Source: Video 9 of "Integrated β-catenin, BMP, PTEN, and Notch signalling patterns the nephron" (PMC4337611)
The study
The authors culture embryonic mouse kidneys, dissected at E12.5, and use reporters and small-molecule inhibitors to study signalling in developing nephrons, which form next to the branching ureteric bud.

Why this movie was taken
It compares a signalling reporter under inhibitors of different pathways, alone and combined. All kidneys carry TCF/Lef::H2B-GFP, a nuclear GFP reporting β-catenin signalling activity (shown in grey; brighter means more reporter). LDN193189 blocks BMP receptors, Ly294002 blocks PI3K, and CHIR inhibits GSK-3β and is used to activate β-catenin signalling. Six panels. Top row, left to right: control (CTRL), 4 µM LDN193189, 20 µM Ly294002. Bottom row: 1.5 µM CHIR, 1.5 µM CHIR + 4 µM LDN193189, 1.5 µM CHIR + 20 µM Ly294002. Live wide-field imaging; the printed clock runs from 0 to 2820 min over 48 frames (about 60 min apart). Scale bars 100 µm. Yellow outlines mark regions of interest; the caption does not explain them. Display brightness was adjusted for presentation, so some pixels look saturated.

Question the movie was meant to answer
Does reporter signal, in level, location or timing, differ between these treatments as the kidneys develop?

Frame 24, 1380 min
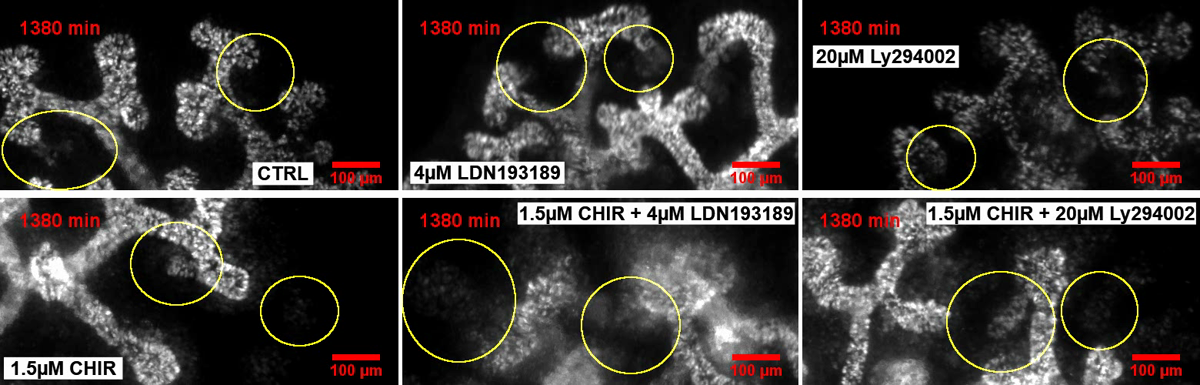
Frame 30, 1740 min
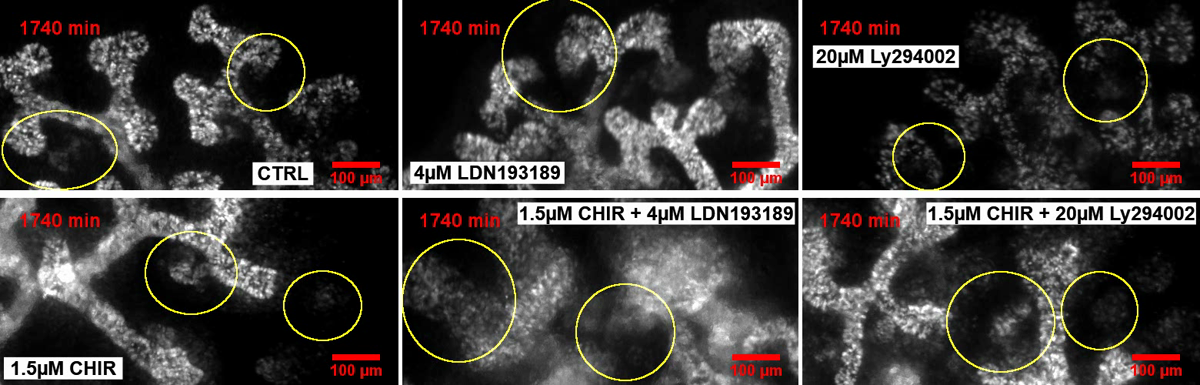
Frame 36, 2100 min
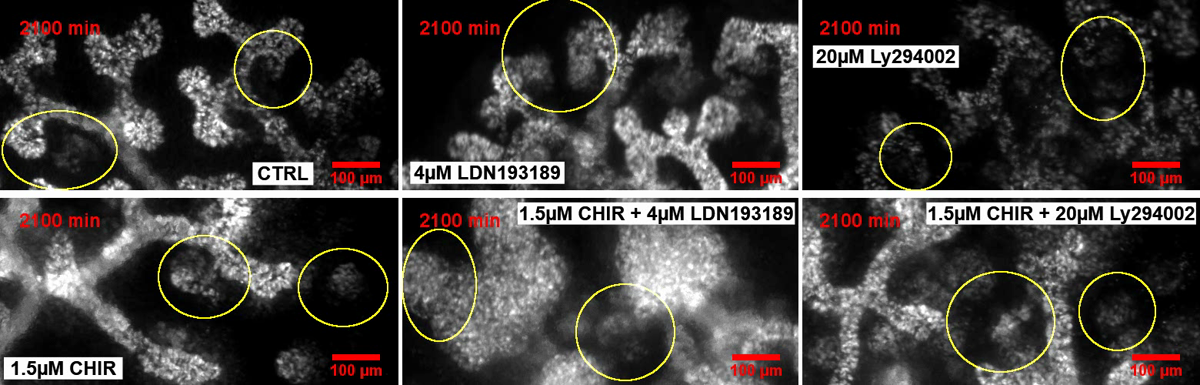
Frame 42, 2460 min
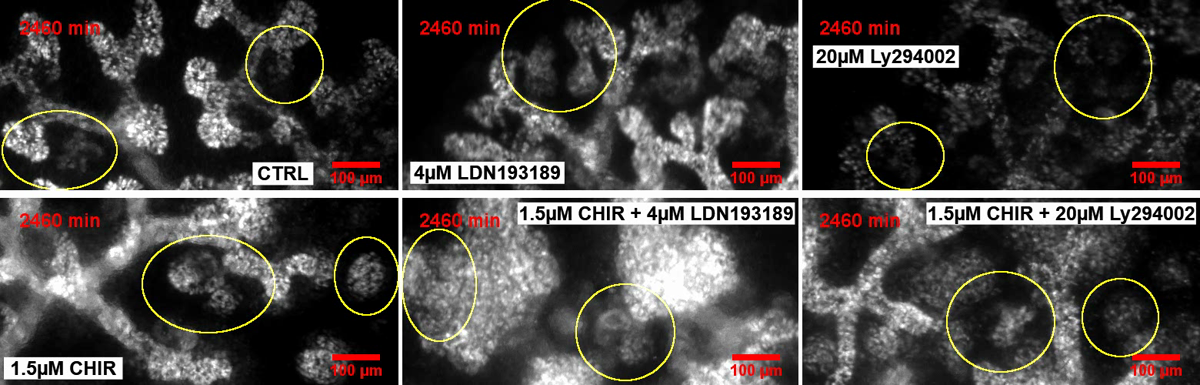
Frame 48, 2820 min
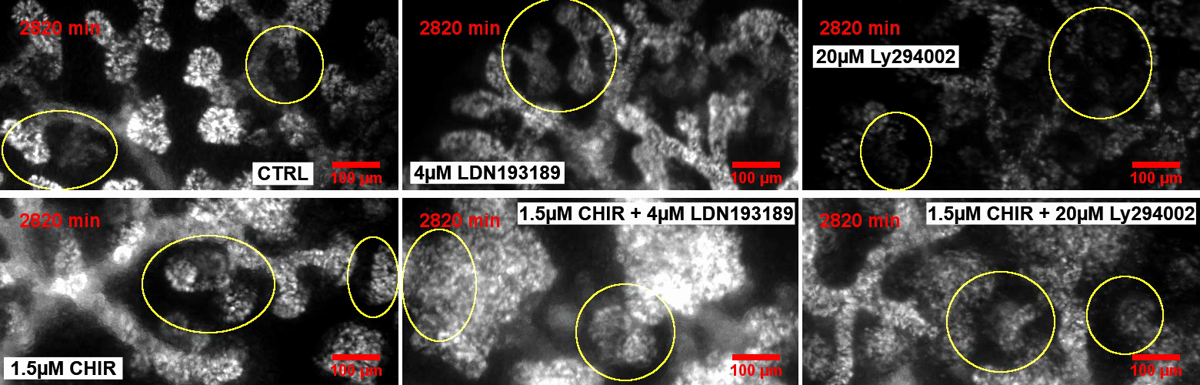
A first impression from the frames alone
A previously uniform bud stalk forms a bright focus that becomes a small ring with an adjoining group of resolved nuclei. Seen: the stalk is smooth and nearly even until about 1740-1800 min. A bright streak then appears in it (clear by 1920-2040 min), and by 2160-2280 min it is a compact, intense patch on one side of the tube. By about 2400 min the patch has a dark centre, like a ring a few tens of micrometres wide. By 2640-2820 min a group of sharply resolved bright nuclei extends from it along the stalk flank. The notes do not describe this. Established: new bud tips normally arise by splitting of existing tips, while lateral budding from a stalk is less usual; nephrons also join the bud through a lumen. Inference: stalk cells may be regaining a tip-like, high beta-catenin state and starting a lateral bud under GSK-3beta inhibition. Alternatives are a nephron lying on or fusing with the stalk, or a deeper branch seen end-on as it grows into focus. The gradual local brightening before the ring appears is compatible with all three.

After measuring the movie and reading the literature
Bright ring forms on a kidney bud stalk
In one stalk of one drug-treated mouse kidney a short stretch brightens, becomes a ring about 40 micrometres wide and gains a neighbouring group of sharp nuclei; it may be an ordinary side branch seen end-on, but an overlying nephron fits nearly as well.

The origin of this structure is untested: the movies carry no bud, nephron or tip marker and no depth series, and the full event occurs in one stalk of one CHIR kidney.

The event itself is real. The stalk between the hub and the next fork develops a bright streak, then a patch, then a ring about 40 µm wide, and finally resolved nuclei on its flank. It starts earlier than described, as a faint streak from about 1440-1620 min, in a stalk that was already uneven. The local peak reaches at least 1.86 times the stalk median, from 1.44 at frame 27, though it was 1.56 at frame 25. Video 8 shows the same kidney, with a modestly bright brightfield body at the spot that green bleed does not explain.

A side branch growing partly out of the image plane is my leading reading, at about 45%. The streak begins inside the stalk outline and grows there, and other arms of the kidney make side knobs in profile. Two supports failed on checking. The nuclei do not sharpen steadily when the measuring box follows the focus (0.139 at frame 30, 0.107 at 45, 0.136 at 48), although they end sharper than the adjacent stalk (0.067-0.081). The similar hub branch proved to be an old tip leaning into view.

A nephron lying on or joining the stalk is close behind (30%). The body resembles the known crook nephron in brightfield, and stalk light plus nephron light would saturate the display. The paper shows nephron-lineage structures beside the tree under CHIR. A deeper branch or bend is next (20%), and the hub tip shows that this happens here. Node retraction is unlikely because the hub-to-fork distance does not shorten by eye.

That CHIR returns stalk cells to a tip-like state is not shown. Wide-field light sums through depth, the reporter protein is stable, the published display is saturated, and control trunks also carry bright bodies.

The source figures and passages examined do not mention the site. Lateral branching is established, at 12-14% of wild-type branches in one culture study and as a listed mode in a review. If this is a bud, it is a single new example of a known kind.

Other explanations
1. Tree-bound nephron or its connecting tubule on or joining the stalk: about 30%. For: nephron-like brightfield; another refractile body just above the fork; nephron-lineage structures close to CHIR stalks in the paper; additive light suffices (flank median 110 plus nephron p90 about 150-160). Against: the signal starts inside the stalk and is brighter than most nephron pixels (median about 90).

2. A pre-existing branch at another depth, or a stalk bend seen end-on: about 20%. For: the hub tip did exactly this, and nearby stalk blurs with time. Against: no separate body is visible here at 540-1380 min, when the stalk was sharper.

3. Node retraction (fork unzipping): about 4%. For: groove at 1920 min; streak toward the northern branch. Against: hub-to-fork distance read by eye does not shorten (about 83 px at frame 18, 90 px at frame 48).

4. Display, drift or saturation artefact: about 1%. Two differently scaled videos and brightfield agree.

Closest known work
Nearest: PMC3219680 (Cer1; opened). In cultured E11.5 kidneys 12-14% of wild-type branches are lateral, 15-22% with Cer1. Same: lateral budding in culture. Differs: no CHIR, no β-catenin reporter, no ring. Left as new: only a possible reporter rise before budding, in one stalk.

PMC4452498 (review; opened): lists trunk elongation then lateral branching within the trunk, and BMP4 as its inhibitor. Differs: no reporter; GSK-3 inhibitors discussed for mesenchyme.

PMC4299504 (node retraction, same first author; opened): lateral branches seen in time-lapse; Y-to-V remodelling. Differs: older cultures, no CHIR, no ring.

PMC4337611 (source; opened): tree-bound nephrons under CHIR, the nearest match for the nephron rival; this site not described.

PMC4760680 (Ret/Etv4) appeared in search, not opened.

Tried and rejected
Rising sharpness of the nuclei: found with a fixed box, lost with a box that follows the focus, so dropped. The early tracked box may overlap sharp stalk. The hub branch as a model of new budding: dropped, since it was there from the start. Fixed-box brightfield values replaced by tracked ones. Peak tracking for timing in Video 8 fails (neighbouring tissue early, saturation late). Intensity cannot separate bud from nephron. The fixed-line stalk profile is affected by drift. Video 3: red bodies lie near CHIR stalks but cannot be matched to this ring. An unbiased count of foci in CHIR and control was not made; crowded control tips overlie the trunk. Searches on GSK-3 inhibition and lateral stalk buds gave no direct match, limited to titles and abstracts of open papers.

